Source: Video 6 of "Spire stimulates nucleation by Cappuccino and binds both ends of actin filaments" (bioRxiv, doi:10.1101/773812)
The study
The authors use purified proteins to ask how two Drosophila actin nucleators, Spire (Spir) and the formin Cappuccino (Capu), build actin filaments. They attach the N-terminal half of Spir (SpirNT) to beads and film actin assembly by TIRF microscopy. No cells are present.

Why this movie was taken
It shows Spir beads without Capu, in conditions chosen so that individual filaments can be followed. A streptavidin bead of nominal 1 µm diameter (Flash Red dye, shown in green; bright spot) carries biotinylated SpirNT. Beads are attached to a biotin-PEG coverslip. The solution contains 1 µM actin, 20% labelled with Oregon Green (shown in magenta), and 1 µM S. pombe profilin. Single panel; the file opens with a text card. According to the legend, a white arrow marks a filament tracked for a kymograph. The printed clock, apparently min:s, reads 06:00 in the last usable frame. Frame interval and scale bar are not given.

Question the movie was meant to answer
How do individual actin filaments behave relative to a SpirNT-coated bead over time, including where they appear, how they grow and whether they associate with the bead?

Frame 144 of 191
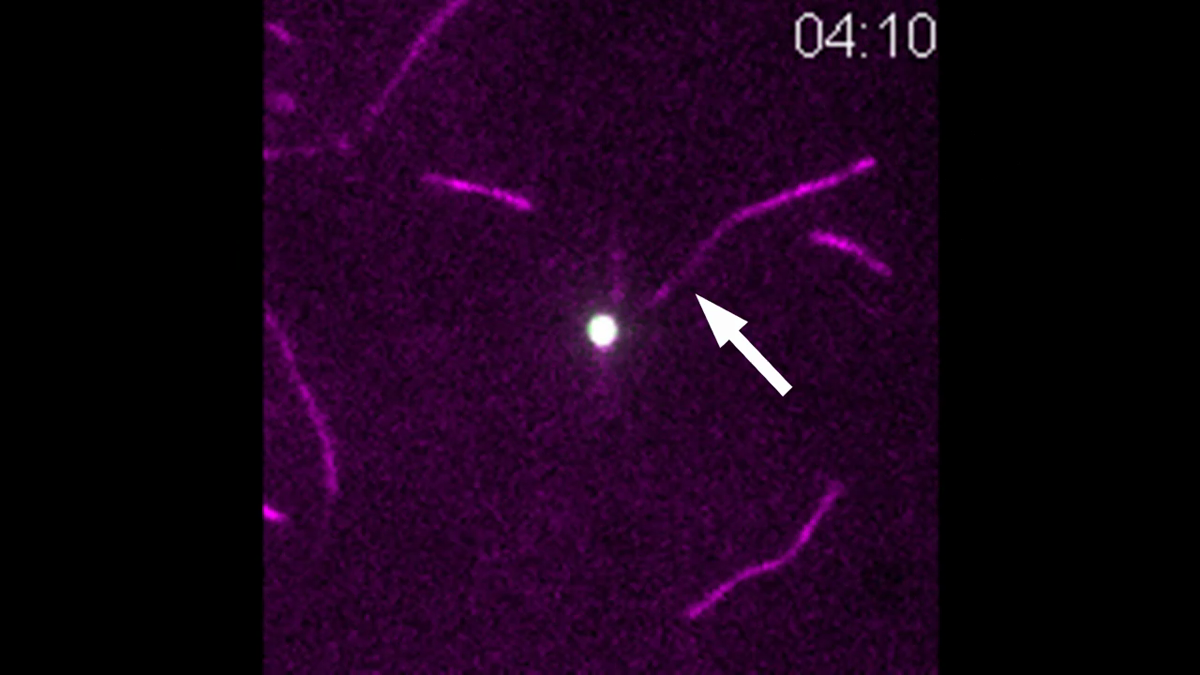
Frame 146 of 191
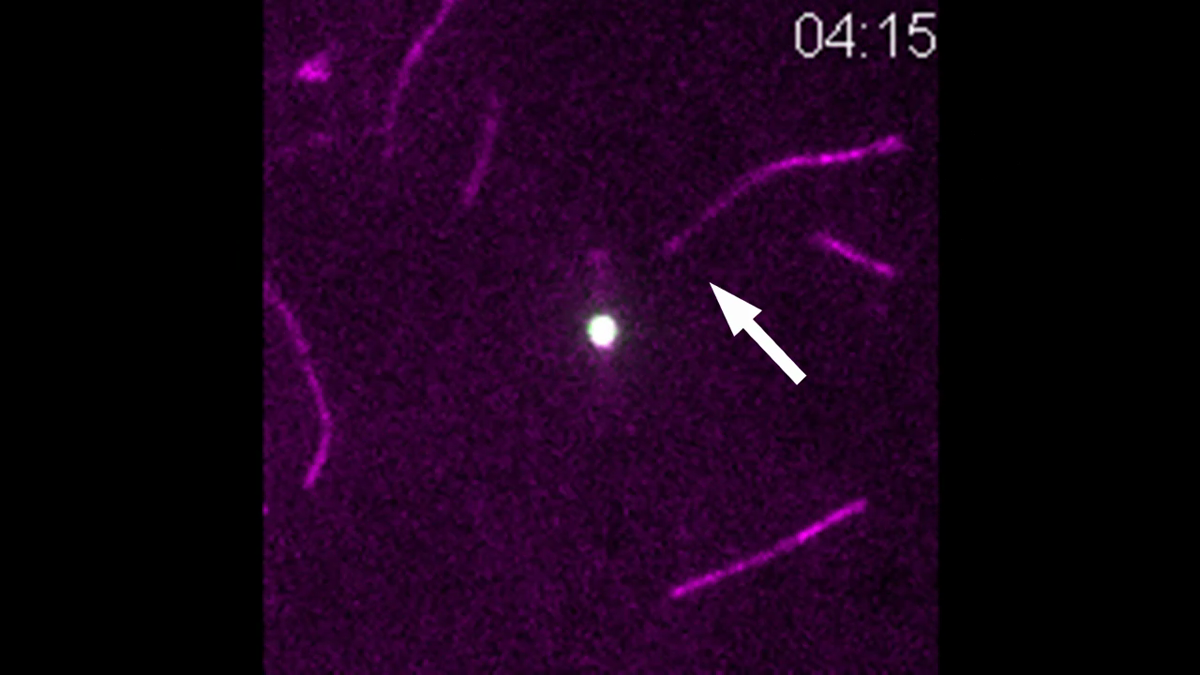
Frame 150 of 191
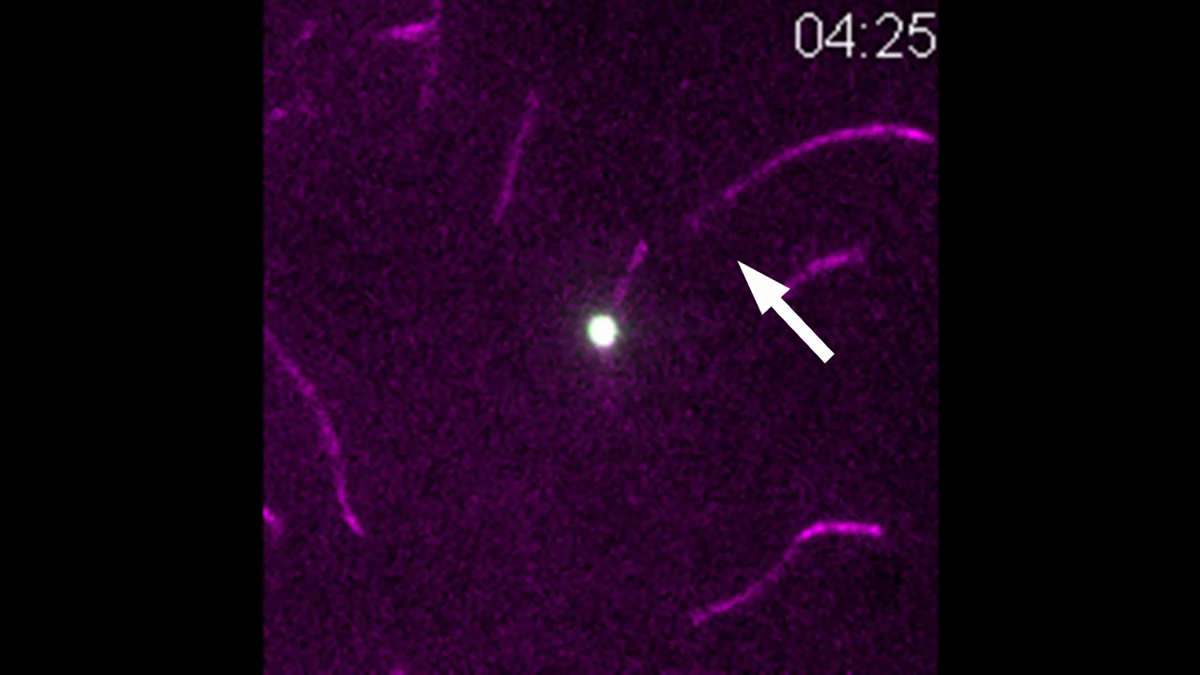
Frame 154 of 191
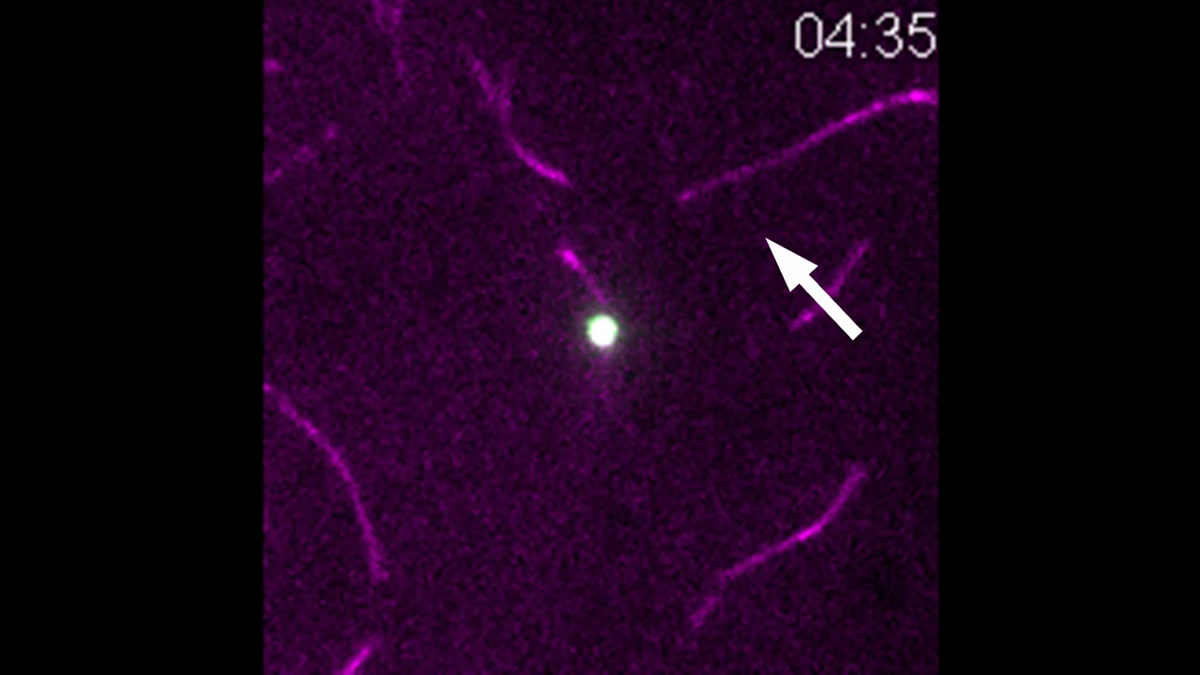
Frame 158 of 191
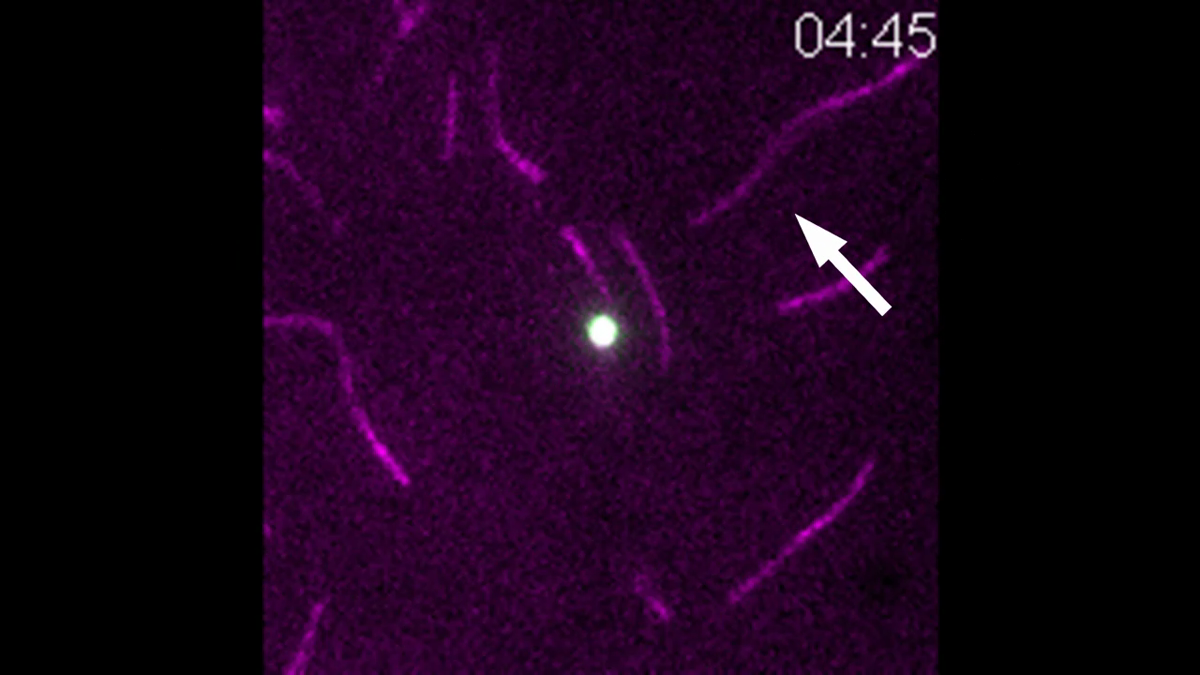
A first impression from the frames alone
The first 'release' may be a break near the bead, leaving a pointed-end-held stub that regrows. Seen: the held filament was about nine and a half bead diameters long before 04:10. The departing filament then shows only about eight to nine, and a piece of about two to two and a half diameters is visible at the bead from 04:10. The lengths roughly add up to the pre-departure length plus a little growth. The short piece has a bright tip, near the distance where the held filament had carried its brighter patch. It later lengthens outward, as a stub held by its pointed end with a fresh barbed end would. Inference: the filament broke and did not let go, so both retention episodes could be one Spir-pointed-end contact lasting from about 00:55 to at least 05:40. That would change any dwell time read from this movie. Established knowledge: Spir has been reported to sever filaments, and light damage or bending can also break them. Against it: at 04:10 the two pieces already point in different directions, and part of either may lie above the TIRF layer.

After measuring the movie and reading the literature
One bead-held actin filament probably broke
In one event, an actin filament that seems to let go of a Spire-coated bead probably snapped about two micrometres out, leaving a short piece on the bead that later grew.

In this movie a single filament is held at a Spir-coated bead with its growing barbed end outwards, and at 04:10 it appears to let go. The first reader proposed that it broke. For this one event the pixels favour a break, at about 80%. Two limits come first: no clean release was measured as a control, and the break falls between two images 5 s apart.

The held filament grows at about 1.03 px/s and is 311-326 px long in its last four images. The departing filament is 254-264 px long in all four images in which it can be measured. That is 78-96 px short of the fitted growth line, but only about 47-72 px short of the last raw lengths, because the held filament had stalled below the line. A short filament of about 65-70 px first appears at the bead in the same image. A ring scan shows no second filament in the ten images before. The pieces add to 327-332 px, about the earlier length.

Two marks agree. A bright inner segment ends 80-88 px from the bead in 14 of 15 traced images from 02:40 to 04:05, near the place where the departing filament now ends. The stub has a dim base and a bright outer end that advances at about 0.7-0.9 px/s, unlike captured filaments, which the authors report do not grow measurably.

Several measurements go against a break. The pieces point about 45 degrees apart at once. The stub is dimmer than the segment it should come from. The departing filament does not lengthen over 15 s, although its barbed end should grow. The stub's first image is weak, 3.9 SD. Tilt out of the TIRF layer could explain these, and could also hide an unbroken inner part; I give that rival about 13%.

The wider claims are not shown. Another filament overlaps the stub from 04:40, so one contact lasting to 05:40 is unproven. The published off rate need not change: this filament is about 3 um long when first seen and Fig. 3D excludes those over 1 um. The kymograph in Fig. 3C seems to stop at the departure, and the passages found do not discuss breakage. Five other movies gave no clear repeat and one ambiguous event.

The cause is untested: light, bending, crossing filaments, a weak joint or Spir severing, which the source cites. The lesson is modest: an apparent release may be a break, so departures are worth checking for stubs.

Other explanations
1) Whole filament released with its inner 50-90 px out of the TIRF layer, and an unrelated short filament appears (about 0.13). For: tilt is common near a 1 um bead; the inner end fades at 260-265 s; the apparent length does not grow; different directions at 250 s. Against: the deficit lasts four images as the filament moves away; the inner end at 250-255 s is fairly sharp; the stub would have to appear in the same 5 s with about the missing length.
2) New filament nucleated at the bead (part of 1). Against: 65-70 px needs over a minute of growth, but no spoke is visible at 200-245 s. It could have been hidden above the TIRF layer.
3) Free filament captured (part of 1). Against: the paper reports capture of barbed ends only, without measurable growth; this one grows outward.
4) Two filaments joined or overlapping that separate at the bright/dim step (about 0.05). Predicts the same lengths. A failed annealed joint would count as a form of break. Against simple overlap: the step stays still for 85 s, where a free barbed end should grow.
5) Duplicate frames, splice or drift: rejected; regular frame doubling only, bead drift about 4 px over the movie.

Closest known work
Nearest opened: the source, 10.1101/773812 (by passages): same filament, shown as retention; cites Spir severing. What is left as new is only that this one departure is probably a break with a stub left on the bead.
PMC3934834 (Spire/Formin 2 ping-pong; opened, searched for severing): the matched passages describe no Spire severing.
PMC9674292 (VopF/L pointed-end elongation; abstract only): WH2 nucleator at the pointed end; differs in protein and in growing that end.
PMC3545444 (myosin fragments bound actin; abstract only): TIRF fragmentation, by motors.
PMC7109186 (microfluidics review; abstract opening only): not checked for breakage.
Bosch 2007 and Chen 2012 are known to me only through the source's citation. Breakage of labelled filaments under light is established knowledge; my searches found no open paper to cite for it.

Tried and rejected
Stub before 250 s by ring scan: absent in 10 of 10 images, 200-245 s. Does the missing length return while the filament is in field (250-265 s)? No, but expected growth is not seen either. Length after 270 s: barbed end out of field. Matching stub brightness to the inner held segment: did not match (stub dimmer); height confounds it. Repeats in five movies: 0 clear, 1 ambiguous. The streak below the bead is scatter or glare. Corrected on checking: the step count is 14 of 15 images, not 15 of 16, and the extrapolated deficit is overstated.

